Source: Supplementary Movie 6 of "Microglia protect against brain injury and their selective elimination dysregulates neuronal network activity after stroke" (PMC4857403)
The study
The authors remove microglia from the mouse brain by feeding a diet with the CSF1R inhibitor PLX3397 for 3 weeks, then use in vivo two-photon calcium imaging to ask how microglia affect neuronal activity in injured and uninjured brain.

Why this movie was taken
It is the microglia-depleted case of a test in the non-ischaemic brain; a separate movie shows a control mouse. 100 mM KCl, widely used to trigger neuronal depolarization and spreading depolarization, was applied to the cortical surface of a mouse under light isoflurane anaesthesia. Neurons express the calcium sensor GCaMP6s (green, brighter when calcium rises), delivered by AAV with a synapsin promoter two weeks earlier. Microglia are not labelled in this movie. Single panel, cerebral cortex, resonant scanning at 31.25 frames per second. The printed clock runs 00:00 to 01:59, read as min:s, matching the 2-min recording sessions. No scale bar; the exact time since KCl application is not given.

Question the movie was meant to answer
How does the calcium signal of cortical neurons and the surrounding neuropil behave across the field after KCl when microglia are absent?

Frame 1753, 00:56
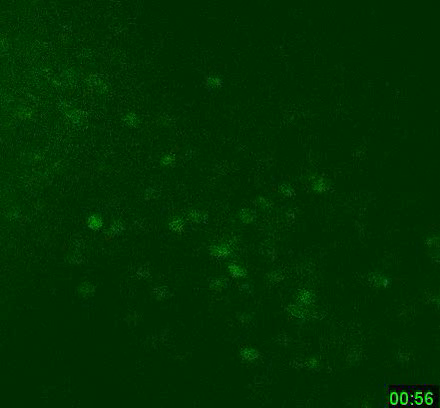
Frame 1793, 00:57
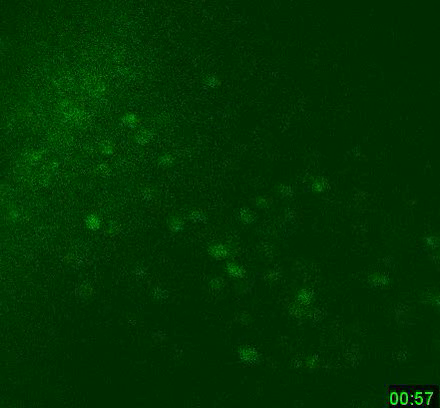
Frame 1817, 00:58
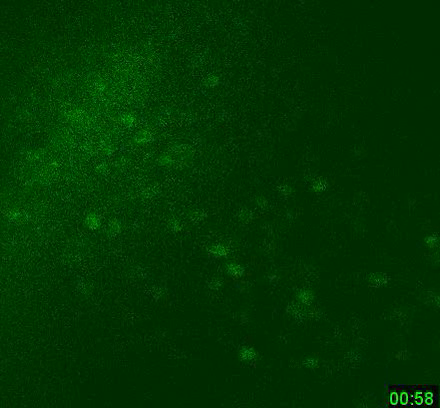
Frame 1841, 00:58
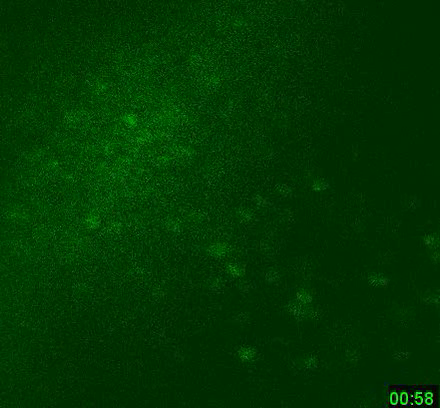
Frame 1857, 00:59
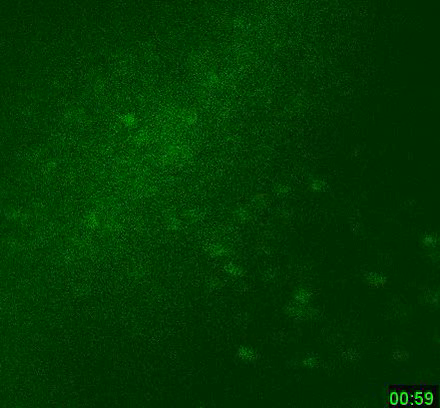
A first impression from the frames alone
One slow, ordered calcium wave crosses microglia-depleted cortex, with somata and neuropil recruited together. The frames show a neuropil glow entering at the upper left near 00:55, crossing the central neurons near 01:00-01:02 and reaching the lower right by 01:04-01:07, as a diagonal band rather than a synchronous flash. Faint somata emerge in sequence as it arrives. By established knowledge, this pace, near 3 mm/min if somata are ordinary size, fits spreading depolarization. It shows that depletion did not prevent the wave in this mouse. Potassium and glutamate as carriers are inferred.

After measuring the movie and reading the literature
A pale depolarization wave crosses microglia-depleted mouse cortex
In one mouse whose microglia had been removed, potassium on the brain surface was still followed by one faint, orderly calcium wave crossing the field at about 4 mm per minute; the paper itself shows it and counts such waves as spreading depolarizations.

After potassium chloride on the cortex of one microglia-depleted mouse, neurons flicker for 55 s, and then one calcium wave enters at the upper left and crosses the whole field. The first reader saw this correctly. An arrival map gives onset from 55.5 to 63.8 s, so well ordered that a plane explains 98.6% of the variance; shuffled maps explain under 1%, and no earlier window tested holds such an event. With the paper's scale the front moves at 3.8-4.1 mm/min, a little faster than 'near 3'. The field slides sideways by about 12 px around the wave, far too slowly to imitate a front.

Cell bodies and neuropil mostly rise together: within 0.5 s in 59 of 84 cells and 1 s in 67 of 84. A somatic response beyond the neuropil glow is clear in only 23 of 84, and 65 of 84 lose contrast as the glow passes. Joint timing is seen; separate somatic recruitment is shown for a minority.

The same analysis finds a front in both control movies and none in the depleted ischaemia movie, the pattern the paper describes. This wave is fainter and shorter than the control KCl wave, although display gain and expression may differ.

The best explanation is a weak spreading depolarization. The decisive test, a field potential or potassium recording in this mouse, does not exist here; the inference rests on speed and form, and on the authors' paired recordings in other KCl experiments. The quiet after the wave looked like further support, but it did not survive a check: the display sits more often at its floor, and only 8 of 15 cells that kept their contrast became quieter. Carriers such as potassium or glutamate are untested.

The finding is not new. The source text describes 'a pale wavefront' in 'neuronal cell bodies and the neuropil', 'considered as an SD for quantification', and cites this movie. Fig. 5b marks the front with arrowheads. The paper reports such events at 20% probability in depleted mice against 80% in controls, so 'depletion did not prevent the wave in this mouse' is already part of its account.

What remains is a speed, which I did not find in the paper. Whether microglial loss leaves propagation speed intact cannot be told from one movie per condition, because the control's clock and stated frame rate disagree by a factor of two. Replicate arrival maps with field potential recordings would settle it.

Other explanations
Seizure-like or normal cortical calcium wave: about 5%. Baseline events are field-wide fluctuations, unlike this single front with slow recovery; normal and ictal waves are usually faster (established knowledge, not checked). No electrical record excludes it.
Passive diffusion of KCl: about 2%. Against: constant speed across the field and recovery within a nominal 25-min KCl application (Fig. 5a).
Focus, brightness or drift artefact: about 2%. Drift is real but far too slow and similar in both halves; the glow is a moving band.
Glial calcium wave: about 1%. The sensor is under a synapsin promoter (given background).
Separate question, not exclusive with SD: apparent somatic recruitment as neuropil glow. It cannot be ruled out for 61 of 84 cells.

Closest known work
Nearest, opened: PMC4857403 (source). Same movie, same wave, same neuropil-and-soma description, counted as SD; I found no speed or arrival map there.
PMC7262908 (passages read): KCl-evoked calcium waves in neurons and astrocytes of mice with microglia; second-wave speeds 27.6 um/s (wild type) and 33.7 um/s (mutant), i.e. slower than the 63-68 um/s here; it cites electrophysiological speeds of about 3.9 and 4.5 mm/min, which are close. Microglia not removed.
PMC9259539 (passages read): review of microglia and SD; its reference list cites the source, Pusic 2014 and Varga 2020.
PMC4081540 (Pusic 2014, title: SD requires microglia): tried, not in the open collection. Varga 2020 (title: microglia alter SD threshold and potassium uptake) did not come up in search. Neither was read, and either could hold the missing speed comparison.
PMC5602748 (abstract only): SD at 2-9 mm/min.
Left as new: only a speed and an arrival map for one already published wave.

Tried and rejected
Soma-specific recruitment in all cells: rejected; 23 of 84 cells exceed their own null, 65 of 84 lose contrast against the ring.
Post-wave silencing: 84 of 84 rings quieter, but floor clipping and only 8 of 15 contrast-keeping somata quieter, so not claimed. Control fluctuations fell less (0.80 to 0.70), measured differently.
Depleted slower than control, or equally fast: not decidable, 1 v 1 movie and an uncertain control clock.
Tissue shift as forerunner of SD: the field moves about 12 px left from some 18 s before the front enters. Control drift (about 3 px) pointed along its wave, and the ischaemia movie differed again; no consistent relation in 3 movies with a wave.

